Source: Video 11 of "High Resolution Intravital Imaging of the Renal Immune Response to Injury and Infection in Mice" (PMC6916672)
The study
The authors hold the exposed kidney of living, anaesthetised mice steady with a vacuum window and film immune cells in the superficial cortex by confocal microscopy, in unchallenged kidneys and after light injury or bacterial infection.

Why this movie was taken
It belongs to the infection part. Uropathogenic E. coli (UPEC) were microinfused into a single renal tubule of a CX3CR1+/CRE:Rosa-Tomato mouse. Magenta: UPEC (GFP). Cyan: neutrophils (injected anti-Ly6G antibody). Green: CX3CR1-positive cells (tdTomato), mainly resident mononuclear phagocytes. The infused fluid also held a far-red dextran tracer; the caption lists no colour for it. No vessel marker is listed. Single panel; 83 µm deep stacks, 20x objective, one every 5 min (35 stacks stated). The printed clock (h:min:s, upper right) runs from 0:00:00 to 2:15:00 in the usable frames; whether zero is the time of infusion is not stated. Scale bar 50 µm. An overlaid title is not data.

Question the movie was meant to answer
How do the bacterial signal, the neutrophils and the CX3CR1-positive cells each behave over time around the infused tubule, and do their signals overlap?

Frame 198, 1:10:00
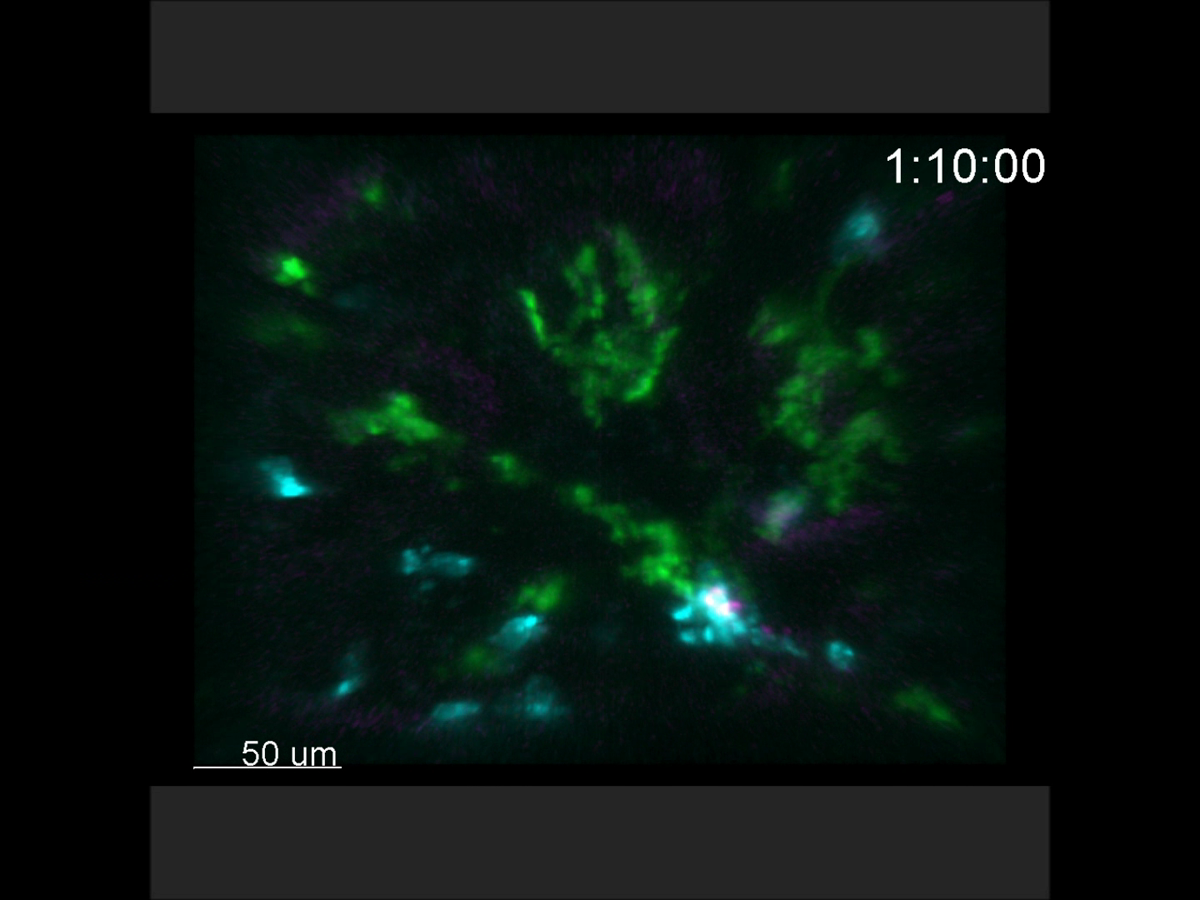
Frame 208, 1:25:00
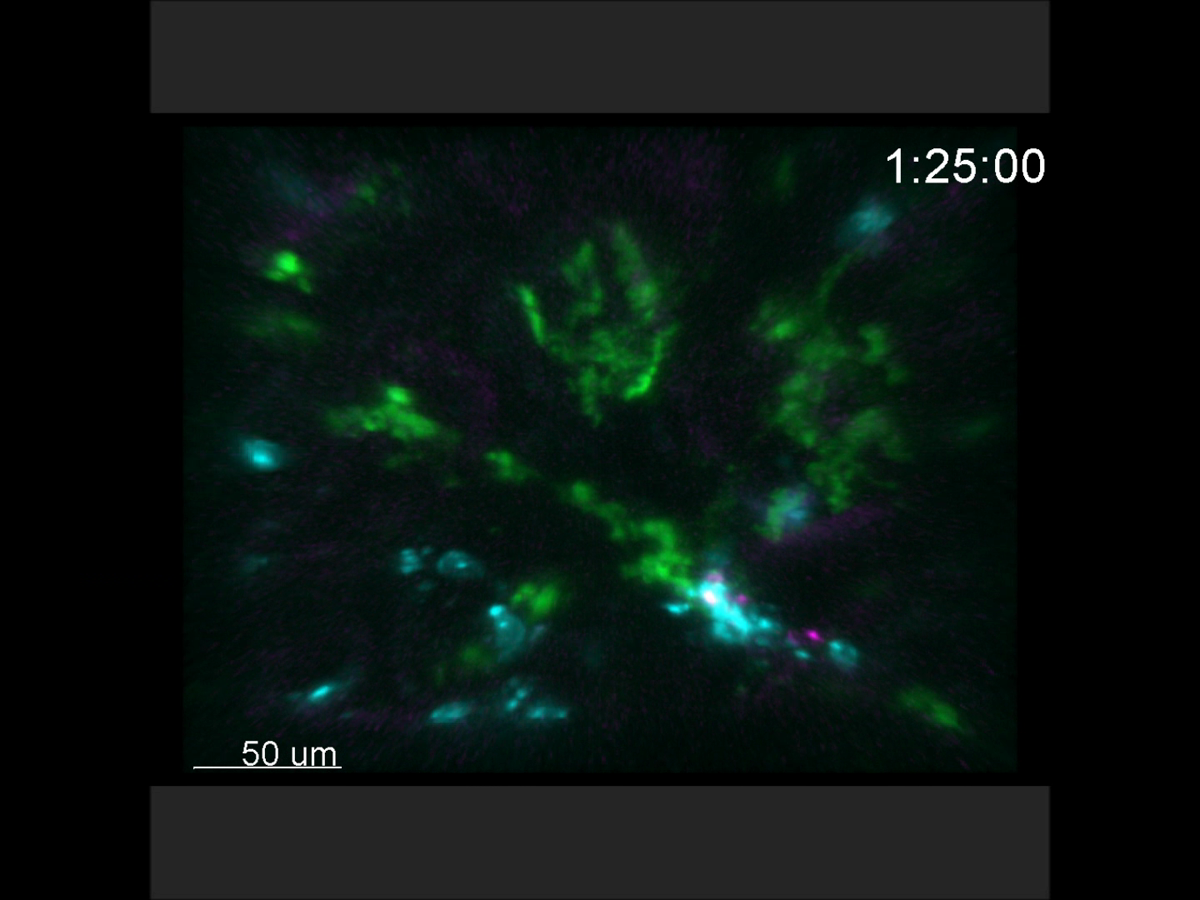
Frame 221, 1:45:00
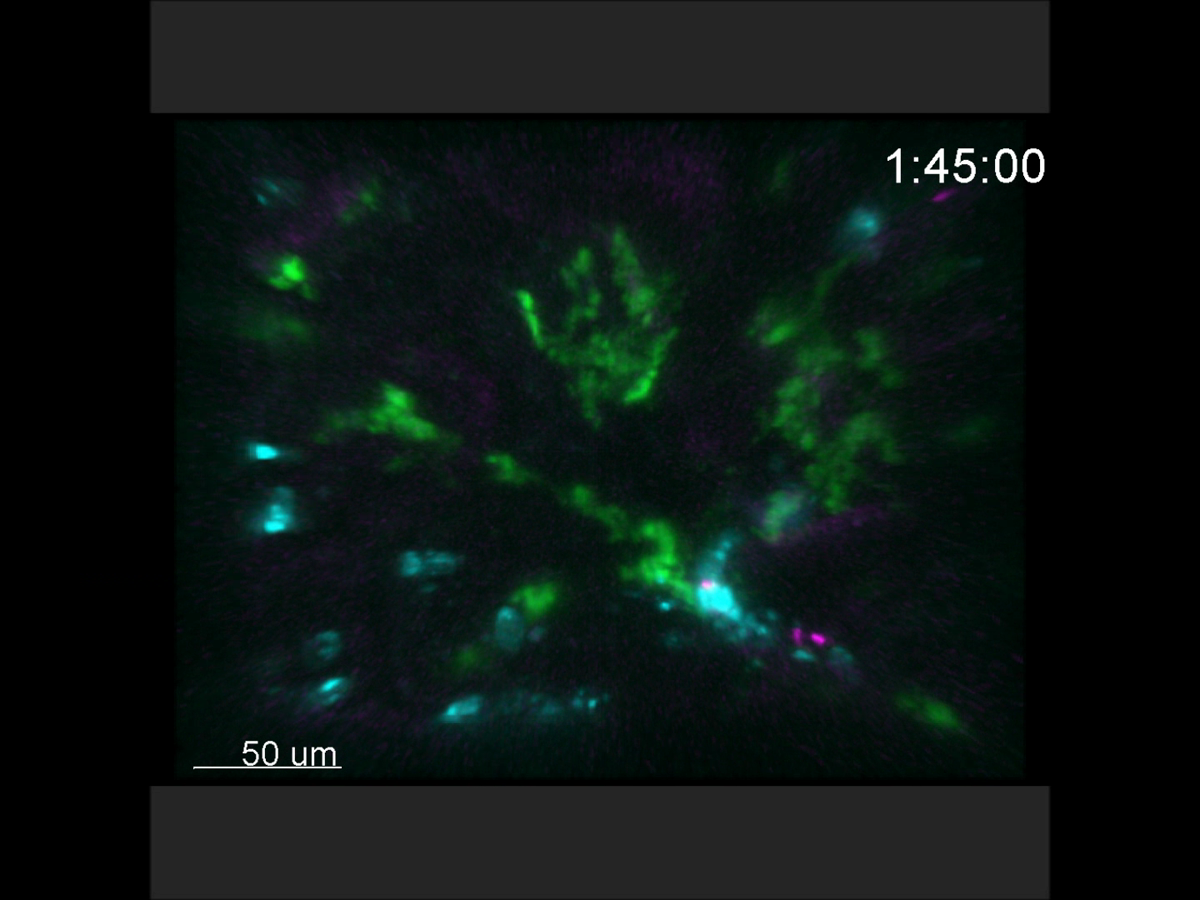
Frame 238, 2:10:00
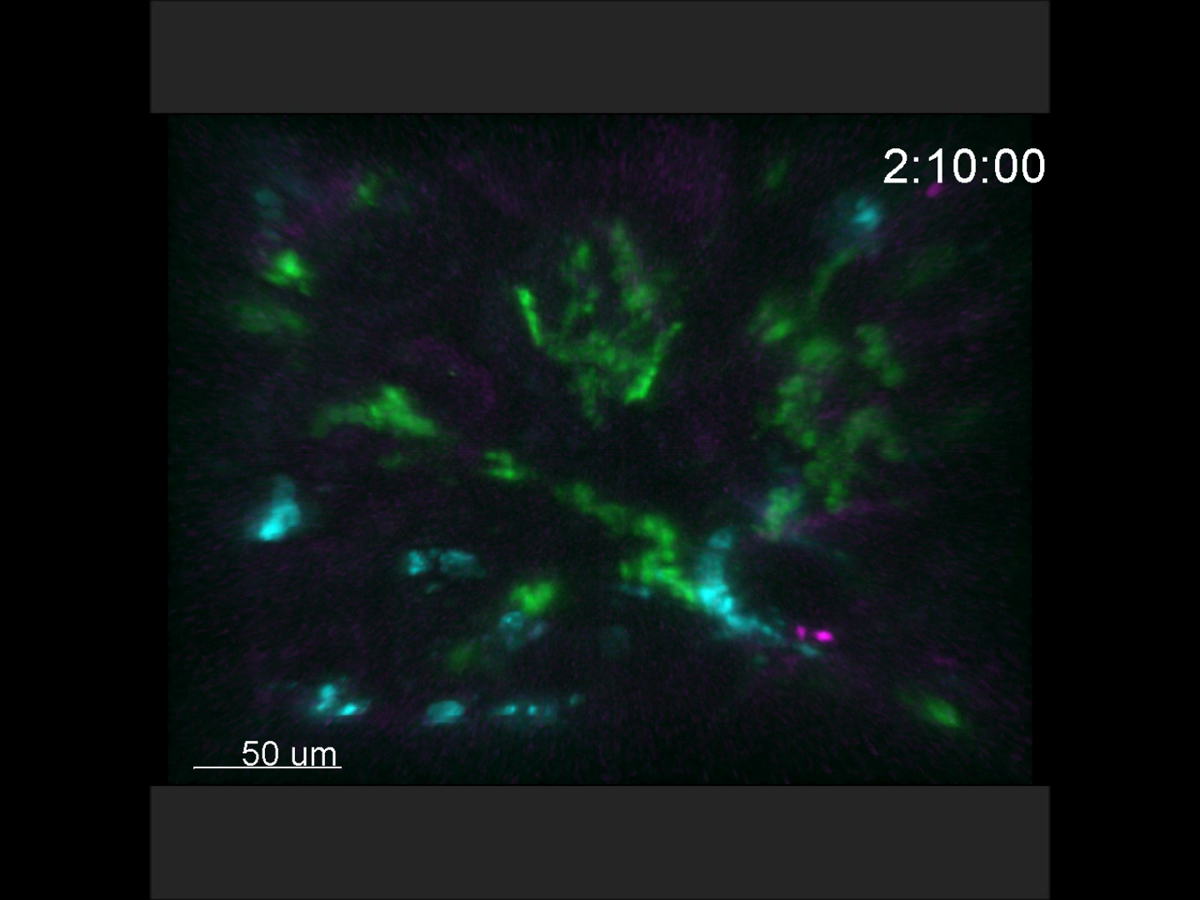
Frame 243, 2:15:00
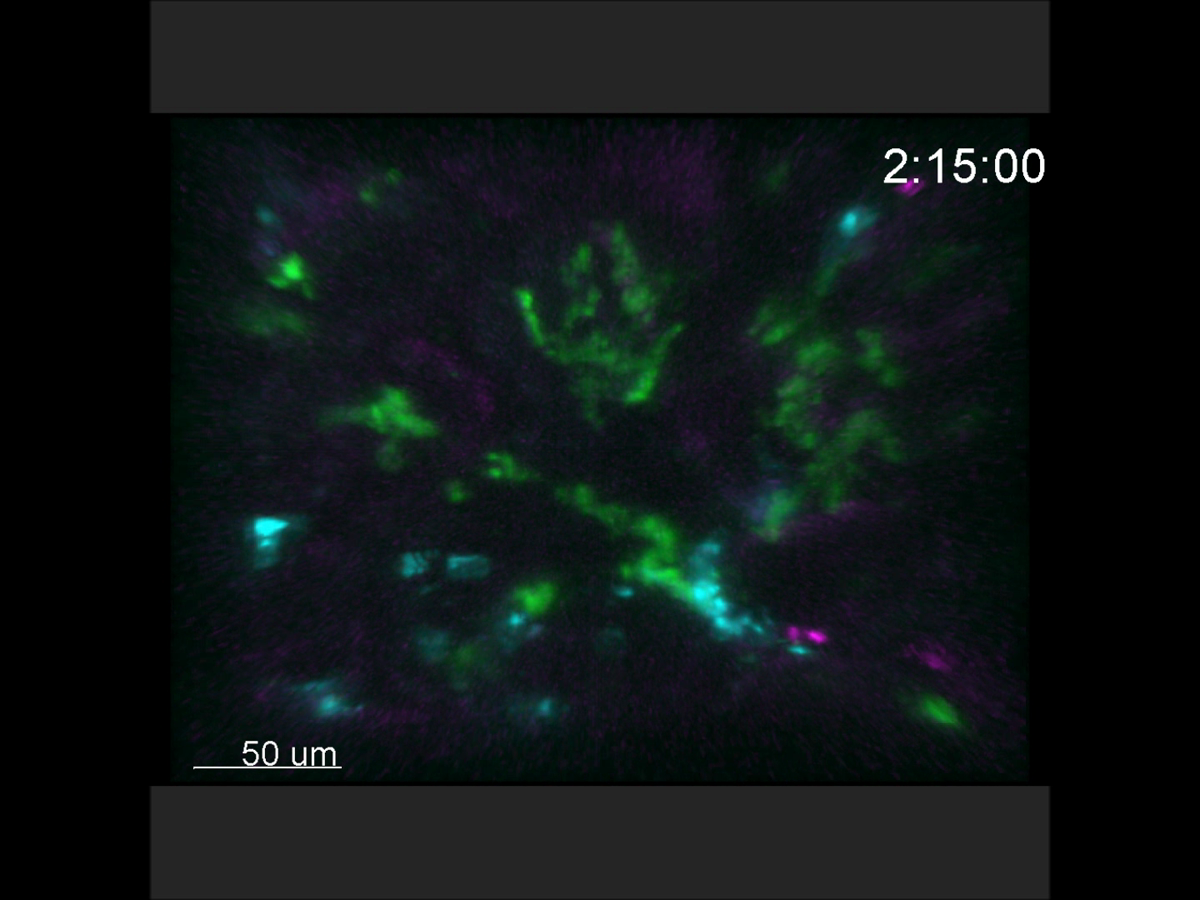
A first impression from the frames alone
Satellite UPEC persist beside a neutrophil while the main bacterial mass is lost. Seen: a compact UPEC spot is distinct by 1:15 and paired by 1:25. Both bodies stay bright to 2:15, about 7-8 µm apart. A small Ly6G-positive body stays about 5-6 µm away for most of that time, and the cluster's edge is close. Over the same hour the main focus falls from about 120 µm² to nothing detectable. The loss is therefore selective, not a general fading of GFP. Inference: the satellites may be shielded inside the tubule or an epithelial cell, be too small a target to trigger swarming, or sit in a phagocyte that does not degrade them. UPEC are known to invade epithelial cells in other settings, but this movie does not show it.

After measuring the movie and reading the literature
Two small bacterial clumps outlast the main one
In one infected mouse kidney, two small clumps of bacteria stay bright near neutrophils for at least 40 minutes while the main clump fades to nothing, but the paper's own figure no longer shows either of them 15 minutes after the movie stops.

Nothing here can establish why the satellites last: depth, tubule walls, viability and the stacks between 2:15 and 2:30 are missing. What can be checked is whether they last, and they do, up to the end of the file.

Both satellites (2 of 2) are present in 9 of 9 stacks from 1:35 to 2:15. The brighter goes from 24.6k to 29.1k units and the second stays near 16-18k, while the main focus falls from 121k to 8k over the same time. Opposite courses in the same stacks rule out bleaching, and the rising background cannot explain them. They lie 7-8 µm apart and the lead about 38 µm from the main focus.

A small Ly6G-positive body lies 4-7 µm from the nearer satellite in projection. Once the pair is stationary, neutrophil signal over both is below that of the surroundings in all 9 stacks. Earlier this is not so: from 0:50 to 1:25 the trailing spot lies in neutrophil haze, so a ride with a neutrophil cannot be excluded.

The satellites probably came from the main focus. A lead spot can be linked outward in 10 of 10 stacks from 0:45 to 1:30, at about 0.5 µm per minute, while landmarks shift by 4 px or less. This track is tentative: stacks are 5 min apart, rival candidates with similar spacing exist, the early spot steps back once, and another faint spot was out there at 0:15.

The paper's Figure 8 answers most of the question. It marks both bodies at 120 min, and in the 150 min panel 0 of 2 remain, although the adjacent neutrophil body and the cluster tip are still in view. The movie as decoded stops at 2:15, so 'persist' mostly reflects where the file ends. Removal is the simplest reading; a different depth is about 35% likely. The text reports only final disappearance of GFP and does not discuss the pair. Figure S1 and Table S1 add nothing.

No other movie repeats it (0 of 3). In the paper's other infection four isolated spots near neutrophils brighten, but the main bacteria grow too. Of the papers opened, none shows this event; the closest describe adhesion and release on a chip and uptake by tubule cells in a live mouse.

Verdict: a real but ordinary lag, one focus in one animal, already plotted by the authors. Late removal of outlying pieces is about 50% likely; protected survivors remain untested and are weakened by the last panel.

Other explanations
1. Carried, then held, by a phagocyte (about 17%). For: the trailing spot lies in neutrophil haze during 0:50-1:25, a spot at 0:15 lies in a neutrophil-positive area, and two bodies may move together. Against: once stationary, cyan in the cores is below the ring in 9 of 9 stacks for both; 0.5 µm/min is slow for a neutrophil (established knowledge). A phagocyte without Ly6G or tdTomato label is not excluded.
2. Shielded in the lumen or an epithelial cell (about 15%). For: fixed position after 1:30, no Ly6G over them. Against: absent at 2:30; no epithelial label. Uptake of UPEC by intercalated cells in live mouse is known (PMC8065053) but is not tested here.
3. Autofluorescent debris or cast (about 10%). For: compact and stable. Against: GFP channel only; marked by the authors in the bacterial clearance figure.
4. Display, bleaching or projection artefact creating the selective loss (about 5%). Against: opposite courses within the same stacks. The remaining few per cent is unassigned.
Separate uncertainties: 'beside a neutrophil' may be projection only (about 35%); absence at 150 min may be a depth change, not removal (about 35%).

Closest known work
Nearest: PMC6916672 (source, opened): Figure 8 marks the same two bodies and their absence at 150 min. Left as new: only the timing measurements and the tentative outward track.
PMC3044688 (opened in passages): same strain, rat tubule microinfusion; colonisation fills the lumen, cleared by 24 h; no outlying foci outlasting a main one in the passages read.
PMC10117878 (opened in passages): tubule on a chip; UPEC attach, detach and release daughters under flow; no neutrophils.
PMC8065053 (opened in passages): single-tubule UPEC perfusion in live mouse; internalised by intercalated cells within minutes; different segment, no clearance course.
PMC10865792 (opened in passages): intratubular UPEC communities that neutrophils surround and enter but fail to clear in androgenised mice; fixed tissue, days.
PMC13556241 (abstract only): S. aureus biofilm excluding neutrophils; different system.

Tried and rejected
General GFP fading or display scaling (rejected). Tissue drift as the cause of outward motion (landmarks 4 px or less). Enclosure in a visibly labelled neutrophil after 1:35 (not supported); before 1:25 it cannot be rejected for the trailing spot. My earlier statement that constant spacing supports joint motion was too strong: similar spacings occur among other candidates. My earlier scale of 3.3 px/µm was wrong; the bar gives 2.97, which restores the first reader's 7-8 µm. Satellite growth: lead up about 20% while the background also rises, so not claimed; Video 10 spots are a positive control for growth, row signal 10k -> 31k. Video 12: no bacterial channel. A faint patch at (933,664) at the end was not pursued.

